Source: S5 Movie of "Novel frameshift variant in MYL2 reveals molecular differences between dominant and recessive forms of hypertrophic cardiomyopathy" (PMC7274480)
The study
The authors examine MYL2 (myosin regulatory light chain) variants in patient tissue, cultured cells and Drosophila. In the fly, they knock down the homolog Mlc2 by RNAi in the heart with Hand-GAL4 and express human MYL2, normal or variant, with the same driver.

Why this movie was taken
It is one of a set of five, one per genotype. This one is a crawling third-instar larva with Mlc2 RNAi plus human MYL2-G162R, a missense variant, raised at 29°C. The living larva is taped down with its dorsal side towards the camera. Red is membrane-bound CD8-mCherry driven by Hand-GAL4, which marks the heart tube (cardiomyocytes) and the pericardial cells. Single panel, widefield microscope; the paper measures the heart between the A7 and A8 posterior denticle belts. Each larva was filmed twice for 15 s; the frame interval of this file is not stated, and there is no printed clock or scale bar.

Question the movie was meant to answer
How does the heart tube move in this genotype, and how much does its width change between relaxation and contraction?

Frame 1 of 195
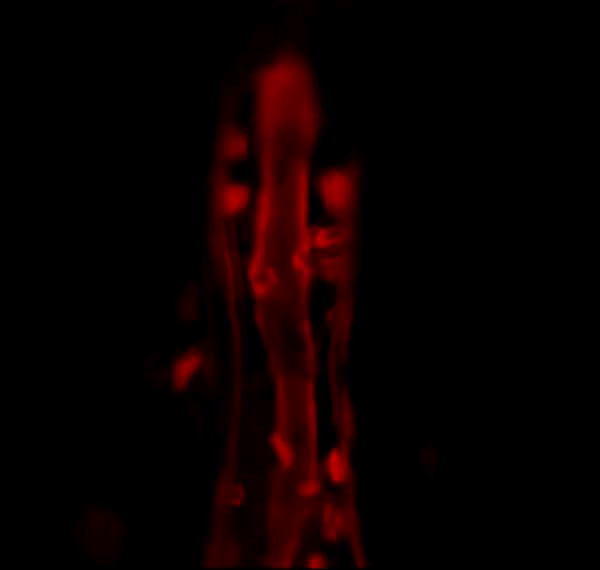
The larval heart is a muscular tube under the dorsal midline, made of two rows of cardiomyocytes enclosing a lumen. In flies generally, its beat is myogenic: haemolymph enters through slit-like ostia during relaxation, then contraction of the wall drives it forward into the aorta. Alary muscles suspend the tube, and nephrocyte-like pericardial cells beside it filter haemolymph.

Each stroke depends on myosin, whose lever arm is braced by the regulatory light chain. Here the fly light chain, Mlc2, is knocked down in the heart and human MYL2-G162R is supplied instead, so the wall's movement tests how well the variant supports contraction and relaxation. Any remaining Mlc2 would also contribute.

At this moment CD8-mCherry marks the cardiomyocyte membranes as two separate edges with a dimmer interior, so the lumen is not squeezed shut. That alone does not say whether the heart is filling or contracting: a working tube keeps some lumen in systole, and one frame cannot fix the phase. Paired thickenings facing each other across the tube are probably ostial cells; larvae have three such pairs, which divide the heart into four chambers (PMC3003684). Rounded pericardial cells flank the heart, and the thin lateral strands may be edges of the pericardial tissue or its suspension. The tube ends broadly and bluntly at one end, probably the caudal chamber, and lies out of focus there, so its width is less reliable.

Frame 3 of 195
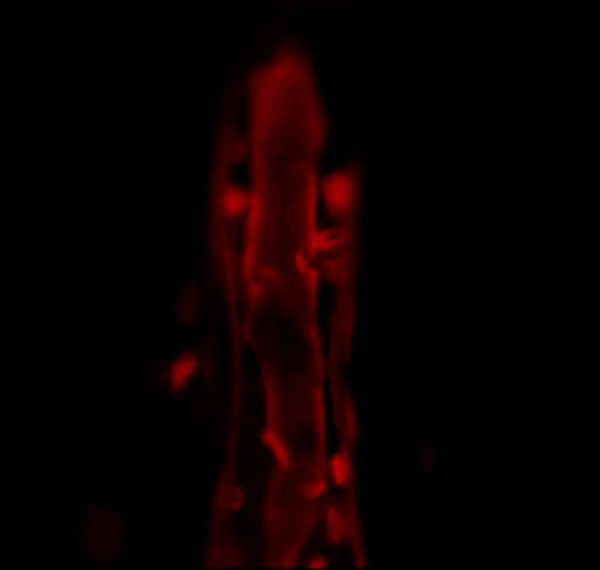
The heart is relaxing and filling. Both rows of cardiomyocytes move apart along the visible tube, widening it by about 45% between the blunt end and the first ostial pair and by about 60% between the two ostial pairs. Frame 2 only repeats the image of frame 1, so the file shows this expansion as a single jump. The pericardial cells beside it barely move, so this is the wall expanding rather than the larva shifting. Frame 1 therefore caught a contracted heart.

Underneath, calcium is probably being pumped back into the sarcoplasmic reticulum and myosin heads are releasing actin, letting the stretched suspension and matrix pull the wall outward. Myosin in this genotype clearly lets go enough to permit substantial relaxation, though one expansion says nothing about its normality.

The ostial cells change shape as the wall spreads: the compact pair becomes separated, inward-pointing lips, with a dark cleft on one side. This fits inflow valves opening to admit haemolymph, although the fluid itself is unlabelled.

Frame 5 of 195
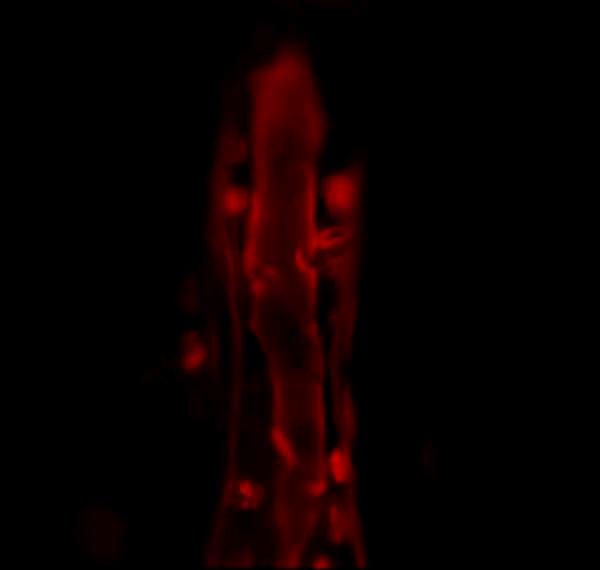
The heart has contracted and largely reopened. By frame 4 both cardiomyocyte rows have moved inward, narrowing the tube by about 35% between the blunt end and the first ostial pair and by about 40% between the two pairs. By frame 5 the first stretch is back almost to its earlier width. Probably calcium entered the cytoplasm, myosin heads pulled on actin, and then calcium removal let the elastic suspension reopen the tube. This myosin pool, G162R plus any residual Mlc2, can therefore both shorten the wall and let go.

The ostial lips bunch together as the wall closes and separate again as it reopens, as expected of inflow valves that close during ejection, though flow itself is unseen.

Recovery is uneven: the segment between the ostial pairs has regained only about 60% of its excursion at frame 5. It may simply relax slightly later than the stretch nearer the blunt end. The outlying pericardial cells also stay displaced toward the heart, so larval movement or tilt may contribute. With only one contracted frame, neither peak narrowing nor stroke speed can be judged.

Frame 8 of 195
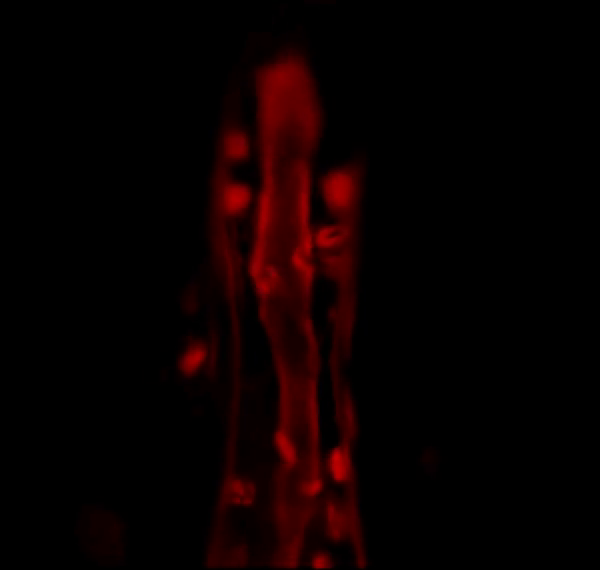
The heart holds its filled state, then goes through another systole. The cardiomyocyte rows stay apart through frame 6 and move inward together by frame 7, narrowing the tube by about a quarter. The wall goes on closing into frame 8, when it is about 30% narrower than at frame 6 on the blunt-end side of the first ostial pair and nearly 40% narrower between the two pairs. Narrowing therefore takes longer than one frame interval, probably because calcium keeps actin open to myosin binding throughout.

The ostial lips already look more folded in frame 6, before the tube narrows, and bunch in frame 7. This hints that the valves close ahead of ejection. By frame 8 they look rounder and looser and the blurred blunt end is slightly wider, perhaps the start of relaxation there while the segment between the ostial pairs is at its narrowest.

The pericardial cells barely shift sideways while a gap opens beside the retracting wall, confirming contraction. Narrow states at frames 1, 4 and 7–8 suggest roughly three frames per beat, or near 4 Hz if the file spans 15 s, so the true extremes may be missed.

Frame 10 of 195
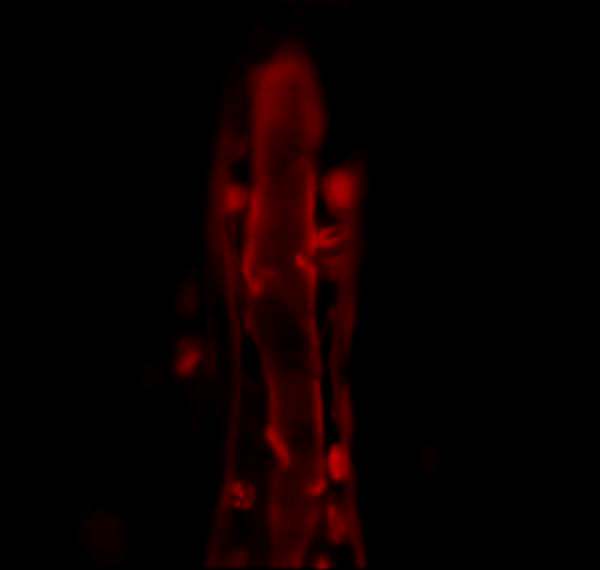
The heart relaxes quickly. Between frames 8 and 9 the cardiomyocyte rows spring apart, widening the tube by about half between the blunt end and the first ostial pair and by about two thirds between the two pairs. Nearly the whole expansion thus fits within one frame interval. Probably calcium has fallen, myosin has released actin, and elastic recoil has opened the wall while haemolymph enters.

The segment between the ostial pairs opens at least as much in proportion as the rest, so its incomplete recovery at frame 5 was not a fixed local stiffness. The ostial lips unfold from rounded bunches into slanting inward flaps.

Frame 10 shows a filled heart again, with the lips slightly shorter, but it does not show that the heart pauses in diastole. The file holds the image of frame 10 in place of missing ones, and the beat's timing fits better if that image belongs to the next filling, with one systole passing unseen.

The wall closes the gap to neighbouring pericardial cells; one cell fades almost completely, probably tilted or pushed out of focus.

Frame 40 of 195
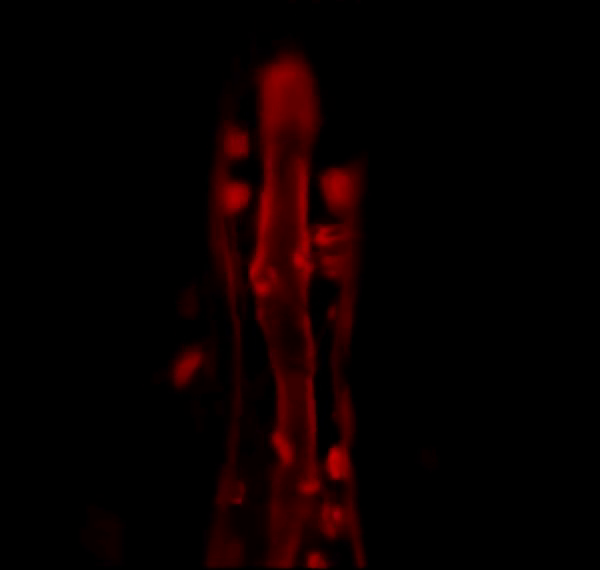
The heart keeps beating between much the same filled and contracted states, with no sign of lasting dilation or weakening. In frame 34 the cardiomyocyte rows stand about as far apart as in frame 10, while by frame 40 the tube is about a third narrower toward the blunt end and about 40% narrower between the ostial pairs. Narrow states at 32, 35, 38 and 40 fit roughly three frames per beat. Their differing depth (40 narrowest, 35 shallower) probably reflects where each frame falls in a fast stroke.

The segments do not reopen together. At 33 and 39 the stretch between the blunt end and the first ostial pair is already more than half reopened, while the segment between the pairs is still close to its narrowest. Relaxation therefore reaches that segment later, as frame 5 hinted, although both narrow together. In other larvae the beat usually travels as a wave from the caudal end (PMC3003684), so a small conduction delay could contribute.

Actomyosin carrying G162R, with any residual Mlc2, thus still supports repeated shortening and release. The ostial lips extend inward as the wall opens (33, 39) and are compact in 37, before the next narrowing, supporting valve closure ahead of ejection. The fading pericardial cell returns at 38 and 40 and dims at 34 and 39, so the beat itself probably moves it through focus.

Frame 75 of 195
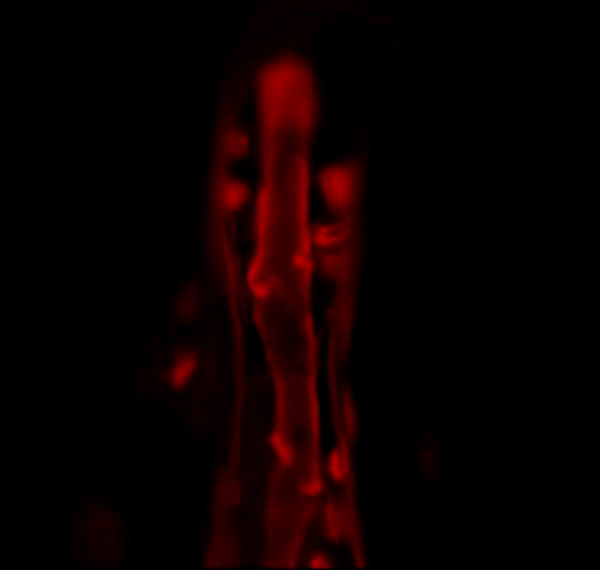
The heart is still cycling between much the same limits: the contracted wall at frames 71 and 75 is about as narrow as at frame 40, and the filled tube at 73 is about 40–50% wider than at 71. Over these many beats, the myosin pool carrying G162R, plus any residual Mlc2, shows no progressive loss of shortening or relaxation.

Ostial shape helps separate phases of similar width. At 74 the lips have bunched while the tube is still fairly wide, and they remain compact at 75 as the wall closes. At 69 they have loosened into loops while the wall is still narrow, as at frame 40, so frame 40 was probably late systole and 75 an earlier part of it. This fits valves that close before full ejection and loosen as pressure falls, though pressure and flow are unmeasured.

Narrow states at 66, 68–69, 70–72 (one image held for three frames) and 75 fit a beat of about three frames. Once such held images are allowed for, the wall so far follows one steady rhythm, so the unequal runs of open and closed wall need no arrhythmia to explain them.

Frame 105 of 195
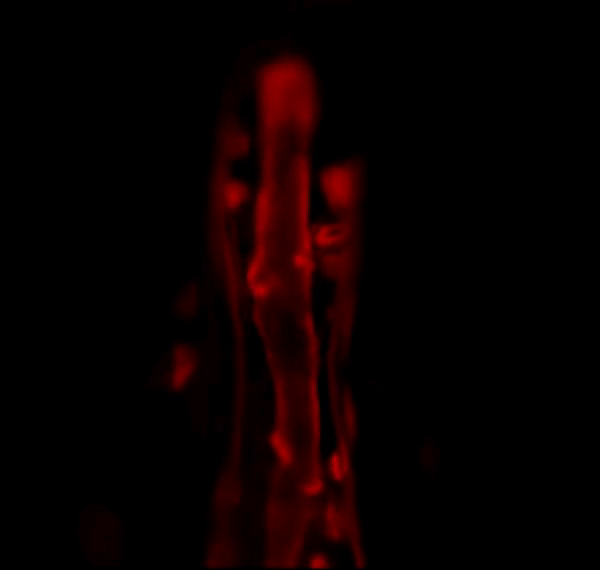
The heart has kept the same working range through many more beats. The contracted wall at frame 105 almost matches frame 75, and the filled tube at 103 is about 35–40% wider than the narrow state at 101. Cardiomyocytes running on G162R, with any residual Mlc2, therefore show no build-up of residual tension or dilation here.

The ostial cells repeat one sequence: the lips reach into the lumen as the wall opens (97, 103), draw compact while the tube is still nearly full (98, 104), and only then does the wall narrow clearly (99, 105). At 98 the tube is in fact wider than at 97, and at 104 the segment between the ostial pairs is still widening although the other stretch may have begun to narrow. The lips therefore shorten before most of the wall moves inward. This strengthens the case for inflow valves closing before most ejection, probably because the ostial cells contract early, although rising pressure could still help to fold the lips.

Frames 99 and 105 look less fully contracted than 96 and 101, probably because they catch systole earlier. Unequal sampled depths therefore do not show weak beats.

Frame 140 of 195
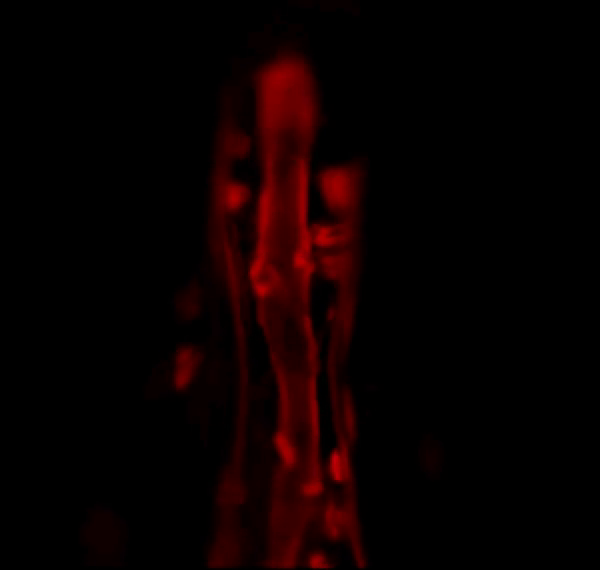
The heart is still working over the same range, with no drift toward dilation or lasting tension after many more beats. At frame 134 the filled tube is about as wide as in earlier diastoles, and at frame 140 the cardiomyocyte rows are roughly a third closer together, or over 40% between the ostial pairs. Frame 140 is slightly narrower than 105 probably because it falls later in systole, not because the beat is stronger.

The ostial cells support this. Their lips reach inward in the filled heart (137), are compact at 138 as narrowing begins, and stay compact at 139. At 140 they form a loop while the wall is still narrow, but that image stands in for missing ones and may belong to the next beat. Better evidence that the lips loosen late in systole comes from 105–106, where they change from compact to looped with the wall still narrow, and from 133, where loops project into the lumen before the tube has fully widened at 134. The valves therefore probably begin to unfold as pressure falls, ahead of most refilling, although neither pressure nor flow is measured.

Compact lips with early narrowing at 135 and 138 fit the roughly three-frame beat. The myosin carrying G162R, with any residual Mlc2, still sustains both shortening and release.

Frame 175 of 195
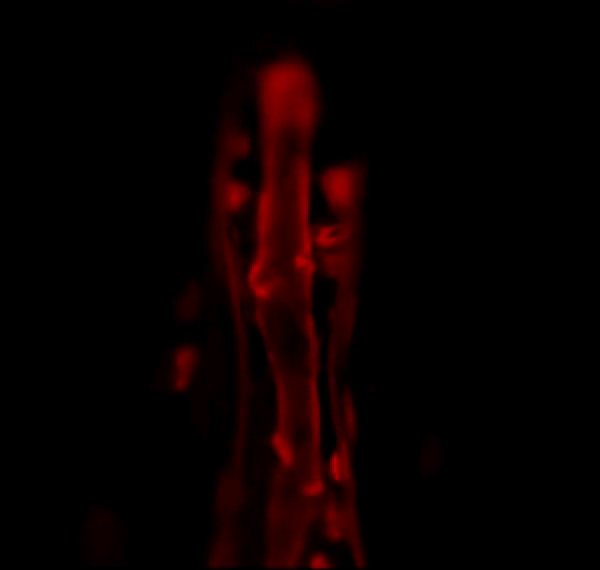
The heart is still pumping between essentially the same limits, so many more beats on G162R, with any residual Mlc2, have brought no visible dilation or loss of shortening. The cardiomyocyte rows stand about as far apart at 167 and 173 as in earlier filled states, and at 166 they are about as close as at frame 140. Frame 175 is slightly wider than 140, with the ostial lips compact rather than looped, so it probably catches systole earlier.

Two strokes, 167–169 and 173–175, match closely: lips reach inward in the filled heart, draw compact while it is nearly full, then the wall closes. They lie six frames, or two beats, apart. Calcium release and myosin activation are therefore probably reproducible here.

The similar, partly narrowed wall at 170–172 is one image held for three frames, not a pause or an uneven beat. Its compact lips and half-narrowed wall fit early systole, and the deepest part of that stroke, before refilling at 173, was not sampled. The steady three-frame beat and the link between compact lips and early systole both still hold.

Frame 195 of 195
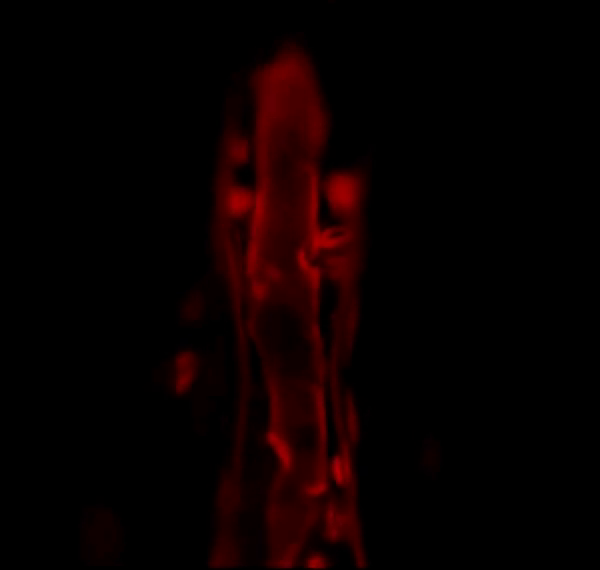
The heart ends the movie refilling after a strong systole, still with no loss of stroke. The filled cardiomyocyte rows of frame 192 close partway at 193 and are nearly 40% closer together at 194. By 195 they have sprung almost back to the filled width. Probably calcium is removed and myosin releases actin quickly enough for elastic recoil to reopen the wall within one frame interval.

The ostial lips are compact at 193 and reach inward at 195. They are also compact in the partly narrowed heart of 189, where both segments are narrowed equally, as they are when the wall closes; this is probably the start of another systole. At 185, by contrast, the lips are looped and the stretch nearer the blunt end has begun to reopen ahead of the segment between the ostial pairs. The fading pericardial cell is bright in the contracted heart (188, 194) and faint in the filled one (186, 192), but remains visible at 189 and 195, so the wall does not set its focus alone; tissue or body movement probably adds to it.

Strokes 186–188 and 192–194 match six frames apart, as did 167–169 and 173–175, which fits two beats of about three frames. Frames 190–192 are one held image, so the filled wall at 191 is no exception. If the file spans 15 s, the rate is a little over 4 Hz. G162R, with any residual Mlc2, sustains a regular, substantial stroke; normality needs the other genotypes.

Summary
The larval heart pumps by alternately shortening and relaxing two rows of cardiomyocytes around a lumen. Calcium-triggered myosin activity probably narrows the tube. Calcium removal and elastic recoil then reopen it, while haemolymph is thought to enter through the ostia. CD8-mCherry shows the membranes, not calcium, myosin or flow.

Frame 1 catches a contracted heart, and the wall has spread by frame 3. It narrows at frame 4, reopens by 5, narrows again at 7–8 and is wide at 9. Contracted states at 40, 75, 105 and 140 are similar, as are filled states at 34, 73, 103, 134 and 167. In the last stroke the heart is filled at 192, narrowest at 194 and almost refilled at 195.

The ostial lips reach inward as the heart fills, draw compact just before clear narrowing and loosen late in systole. The heart shows no progressive dilation or loss of shortening. Every tenth frame is held for three (10–12, 20–22 and so on), in place of missing images. Allowing for this, the beat keeps one period of about 3.05 frames throughout, roughly 64 beats. That is near 4.3 Hz if the file spans 15 s, which is not stated.

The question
Both cardiomyocyte rows move inward and outward repeatedly while the pericardial cells beside them hardly shift, so the motion is a real stroke rather than larval displacement. Between typical filled and contracted states, wall spacing falls by about 32% between the blunt end and the first ostial pair and about 40% between the two pairs. These values use the middle of each wall; outer edges give about 30% and 35%. The range is the same in the first, middle and last third. Frames 8–9, 103–105, 173–175 and 192–195 show the stroke best.

Sparse sampling may miss the extremes, and without a scale bar absolute width is unavailable. The rhythm is regular: one fixed period accounts for about 70% of the width variation, and its phase wanders by only about a tenth of a beat. A beat about twice as fast would look the same at this sampling, but larval hearts are reported nearer 2–3 beats per second (PMC3003684). G162R, with any residual Mlc2, supports substantial contraction and relaxation. Whether this is normal needs measured groups: the single companion films show hearts tilted or partly out of focus, so their widths do not compare fairly.

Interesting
First, the ostial lips draw compact while the tube is nearly full (98, 104, 138), and at 98 the wall is still widening. Ostial cells may contract early, or rising pressure may fold them. The sequence recurs in many beats; compact lips at 172 and 189 also fit early systole. Fast imaging of calcium and tracer particles could separate the causes.

Second, the segments narrow together but reopen in order. In eight of nine frames caught halfway through reopening (33, 97, 106, 118 and 185 among them), the stretch nearer the blunt end leads the segment between the ostial pairs. Later calcium removal, a travelling wave or regional suspension could explain this. The larger proportional change between the pairs needs no stronger muscle, because that segment is narrower and its walls move through nearly the same distance. Confidence is fairly high for the order and low for the cause. Faster imaging along the whole tube would test it.

Third, the kymograph's runs of contracted wall (around 28–32 and 98–102) or open wall (around 118–122) come largely from held images, with the rest from sampling a three-frame beat. They are not evidence of arrhythmia. The same analysis of the single control film gives a longer beat, about 3.9 frames, so this larva's heart appears faster if both were filmed alike. One animal each cannot tie that to genotype; counting beats in many larvae of all five would.

